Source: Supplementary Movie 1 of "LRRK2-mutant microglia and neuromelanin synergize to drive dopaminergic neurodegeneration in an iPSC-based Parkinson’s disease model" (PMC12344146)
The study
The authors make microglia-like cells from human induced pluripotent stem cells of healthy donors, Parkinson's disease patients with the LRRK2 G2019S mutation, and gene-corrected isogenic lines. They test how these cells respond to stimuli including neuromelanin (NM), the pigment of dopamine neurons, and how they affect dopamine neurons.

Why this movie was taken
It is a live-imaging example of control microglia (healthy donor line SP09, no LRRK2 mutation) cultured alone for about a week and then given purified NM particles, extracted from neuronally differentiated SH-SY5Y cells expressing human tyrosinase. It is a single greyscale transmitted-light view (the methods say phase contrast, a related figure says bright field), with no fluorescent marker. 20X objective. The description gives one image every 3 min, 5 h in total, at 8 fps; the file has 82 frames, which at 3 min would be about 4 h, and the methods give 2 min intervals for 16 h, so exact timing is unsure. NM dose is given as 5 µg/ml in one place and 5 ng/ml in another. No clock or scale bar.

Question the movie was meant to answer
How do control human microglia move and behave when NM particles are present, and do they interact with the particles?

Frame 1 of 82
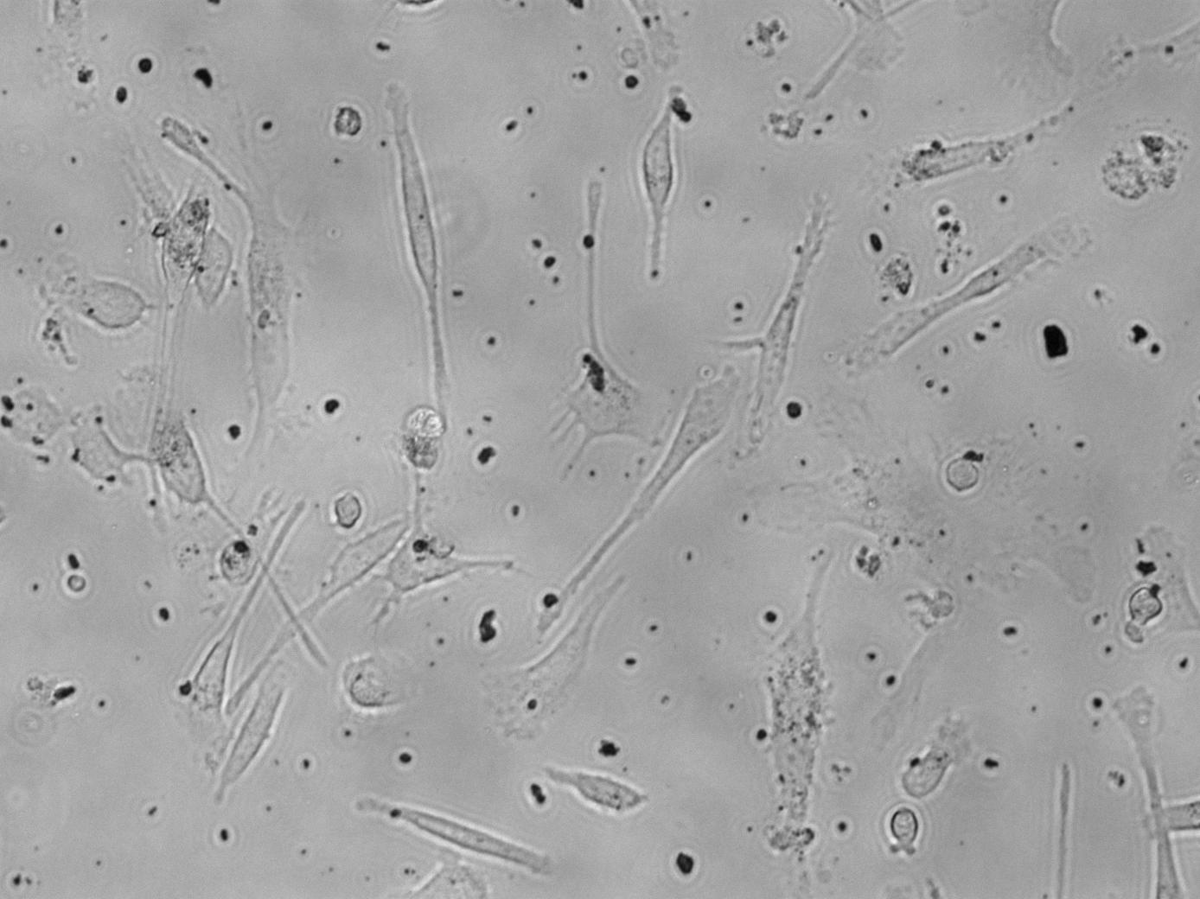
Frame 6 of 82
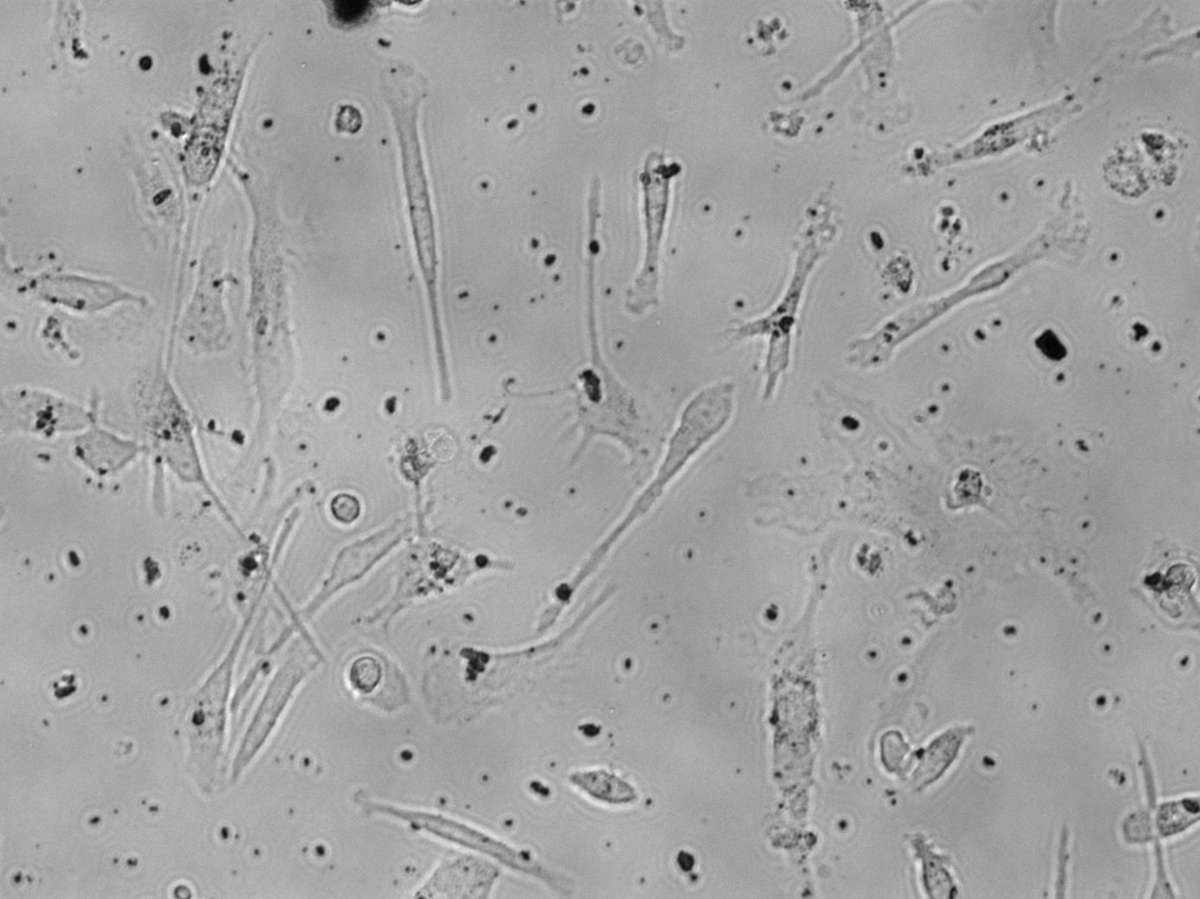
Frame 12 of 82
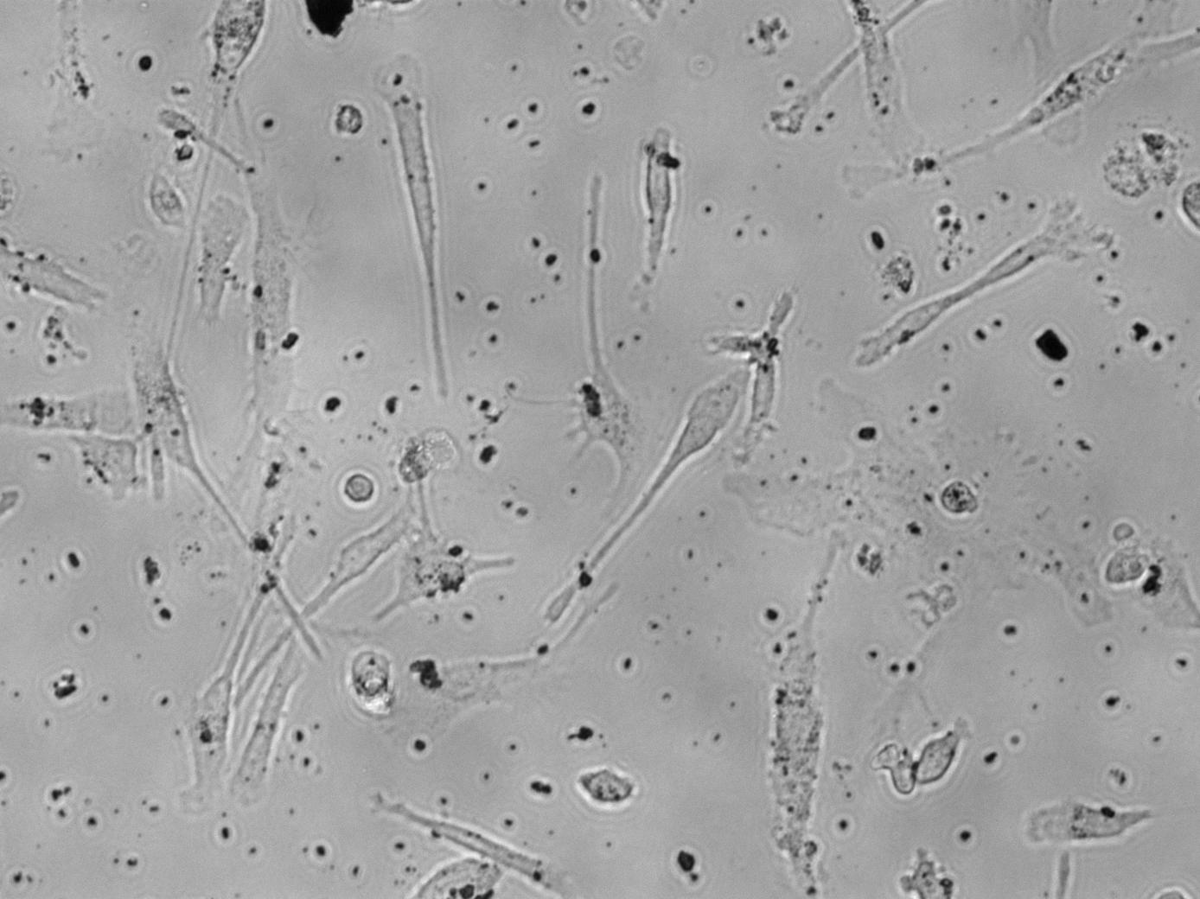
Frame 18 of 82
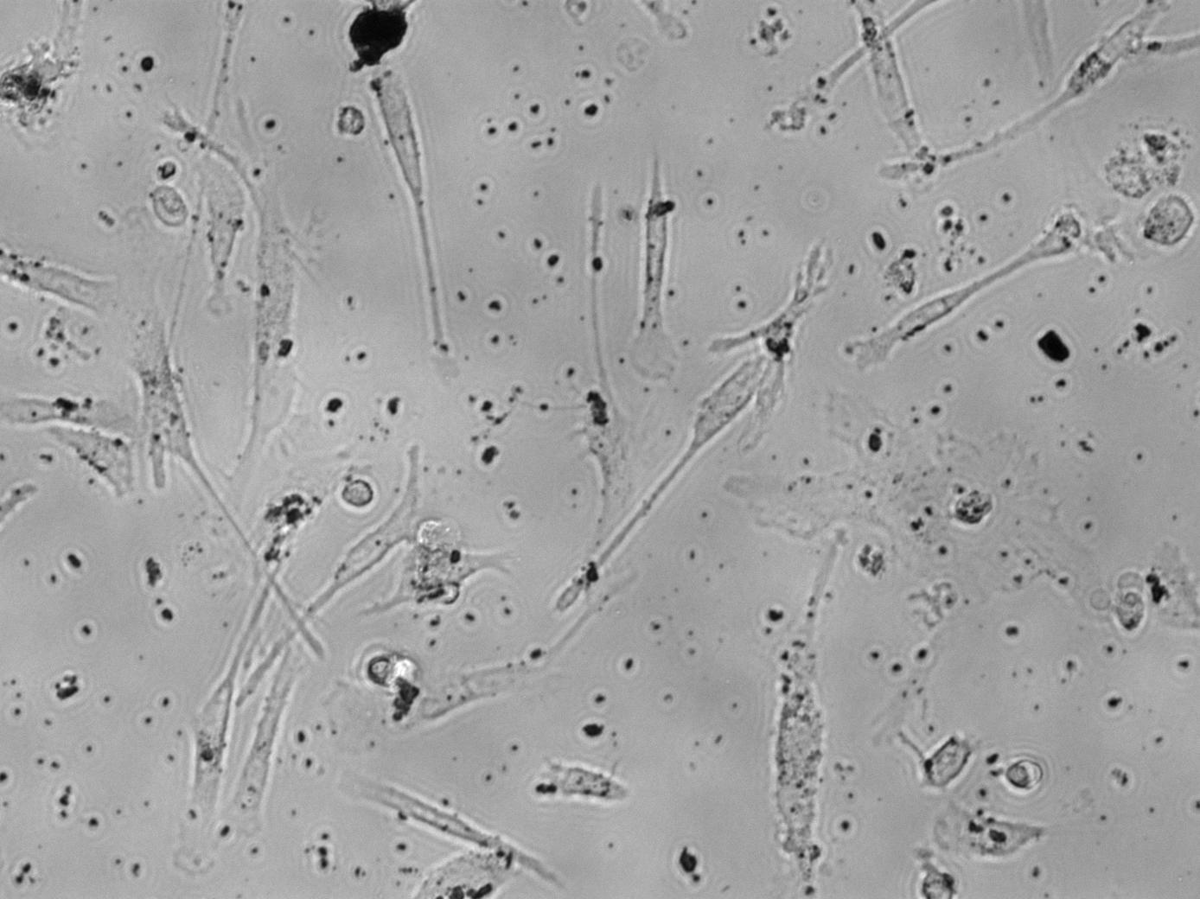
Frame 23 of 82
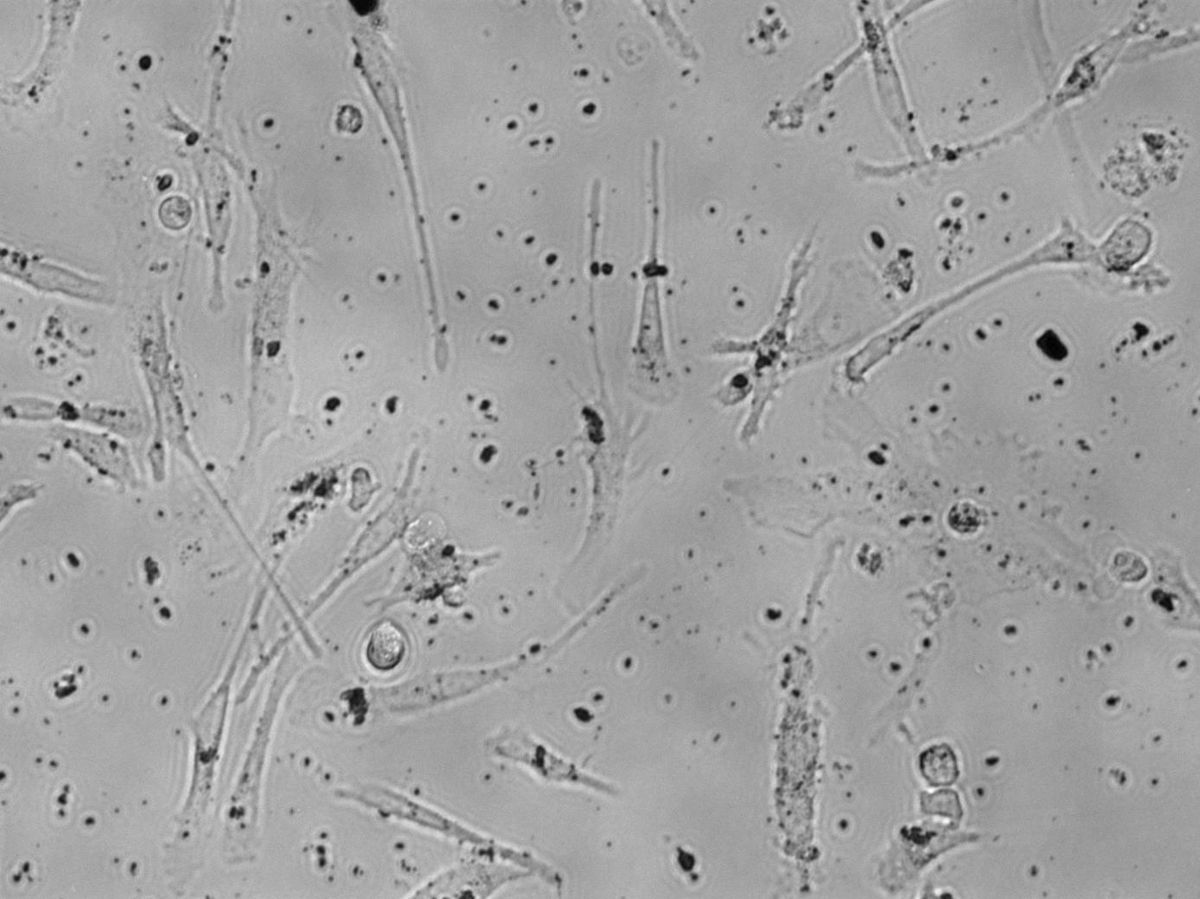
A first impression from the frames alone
Movie-long inward conveyor of pigment on the very flat cell, with different speeds for different grains. Seen: an oval grain makes a large step at frames 1-3, then creeps almost without pause toward the granular region for about 60 frames. Nearby grains off the cell stay put. A second grain does the opposite, creeping along the edge around frames 49-65 and speeding up later. Grains end in a row or cluster near the centre. Known: retrograde actin flow is often faster at the outer edge than further in, and carries surface-bound particles. Inference: the first grain fits that pattern. The late acceleration of the second fits a switch of transport mode, such as engagement of a flow zone or entry into a motor-driven vesicle. The notes followed only the second grain, so the slow early conveyor is new here. It may be a collection mode for cells that do not crawl.

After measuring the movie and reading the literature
Flat microglia reel in pigment from all sides
In one movie, one very flat human microglia-like cell that hardly moves draws many pigment grains from its edges to its centre (60 of 69 moving tracks go inward), at speeds that differ between grains and over time, while grains just outside the cell stay still.

The cause cannot be tested here: there is no label, no inhibitor and no second movie. What follows is one cell.

A very flat control microglia-like cell on the right of the field collects pigment without crawling away. After jitter correction, grains over its thin lobes move inward from left, top-left, top, right and lower right and gather beside its granular centre. Of 69 tracks of moving grains more than 45 px from the centre, 60 go inward, median 1.8 px per frame. Of nine grains checked near the cell, seven hold position within about a pixel, and one of these vanishes after frame 56; kymographs show slanted lines on the cell and vertical lines off it.

Both grains of the first reader can be matched. The large oval one steps 22, 16, 11 and 6 px in frames 1-5, then moves 1.4-4.4 px per frame for about 40 frames until it joins the cluster. The second rests outside the cell until frame 54. A lobe sweeps over it, it creeps at about 3 px per frame, then runs at about 11 px per frame along the concave edge. A third grain also starts moving only when that lobe overruns it. So in two of two cases inspected closely, motion follows capture by the margin.

The proposed mechanism is partly supported. A flow that is fast outside and slow inside is not a general rule: the outer half is faster in 19 of 35 tracks, and 11 of 25 tracks speed up inward, 6 slow down, 8 do neither. Neighbours partly share speed but can differ strongly. Texture motion did not resolve a flow. The right lobe was changing shape during the second grain's run, so reshaping may contribute. Whether grains lie on or in the cell is unseen, and so is whether some still grains at the right margin were overrun without moving.

My best account is margin capture followed by mixed transport, actin-coupled and perhaps later in phagosomes. Each part is known: slow-then-fast phagosomes (PMC9512794), dynein and actin in phagosome transport (PMC5719076), beads riding actin flow (PMC5299216), and microglial lamellipodia drawing in debris (PMC6427835).

The source paper reports phagocytosis and uptake counts. Its Supplementary Fig. 3b shows a spread control cell with central pigment, and I found no grain transport or speeds there or in Figs 1-3. What is left as new is the tracking of neuromelanin grains across one such cell. I score it as a new case of a known kind. Membrane and actin labels with actin, myosin and dynein inhibitors would test the cause.

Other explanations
1. Surface retrograde actin flow or contraction alone, about 0.22. For: slow steady motion; neighbours partly share speed (rho 0.43); 38% of texture patches inward vs 6% outward in frames 9-20. Against: texture median zero and some off-cell patches non-zero, so inconclusive; one clear pair with unequal speed; 11 of 25 tracks speed up inward.

2. Phagosome transport on microtubules from the start, about 0.12. For: directed runs, speed changes. Against: in 2 of 2 inspected cases motion begins as the margin arrives.

3. Lobe retraction or cell reshaping dragging grains, about 0.08. For: the right lobe changes shape at frames 55-74, during the second grain's run; the granular centre shifts. Against: opposite-sided grains converge at once and part of the margin is stationary.

4. Drift, settling or mistaken identity, about 0.03. Grains do settle in frames 2-4 and automatic links can swap near the crowded centre. Against: still off-cell grains; the large oval is alone and constant in area.

5. A round cell resting on the flat cell moves grains: possible near it, cannot explain the far lobes.

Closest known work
Nearest: PMC9512794 (opened, passages): macrophage phagosomes move slowly for minutes, independently of microtubules, then run centripetally up to 0.1 um/s. Same: slow then fast inward motion. Differs: labelled beads, fine time sampling, mechanism tested.

PMC5719076 (opened, passages): macrophage phagosomes move to the nucleus with size-dependent persistence; effective 0.7-2.3 um/min; dynein and actin contribute. Differs: here speed does not track blob area (rho 0.10, p=0.49).

PMC5299216 (opened, passages): beads on fibroblast lamellipodia move inward at 46.6 nm/s, like actin. Differs: cell type, much faster, drug-tested.

PMC2518865 (opened, passages): virus particles ride actin protrusions to the HeLa cell body at 2.2 um/min, all alike on one protrusion.

PMC6427835 (opened, passages): microglial lamellipodia extend round myelin debris, then retract and internalise it. Differs: no grain tracks in what I read.

PMC9866147 (search result only): microtubule bundles at the macrophage edge.

Left as new: tracks of neuromelanin grains across one flat human microglia-like cell.

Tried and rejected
Texture motion as a readout of flow: median zero, off-cell patches sometimes non-zero. General outer-fast/inner-slow rule: 19 of 35, p=0.50. Size setting speed: rho 0.10, p=0.49. A regular slow-to-fast switch: 11 of 25 speed up, 6 slow, 8 neither. Blob turnover as a settling test: 29-41% unmatched in every frame pair checked, too noisy. Four of seven reference patches were lost at some point; the per-frame median of well-matched patches was used. Whether right-margin still grains lie under the cell: undecided from images.

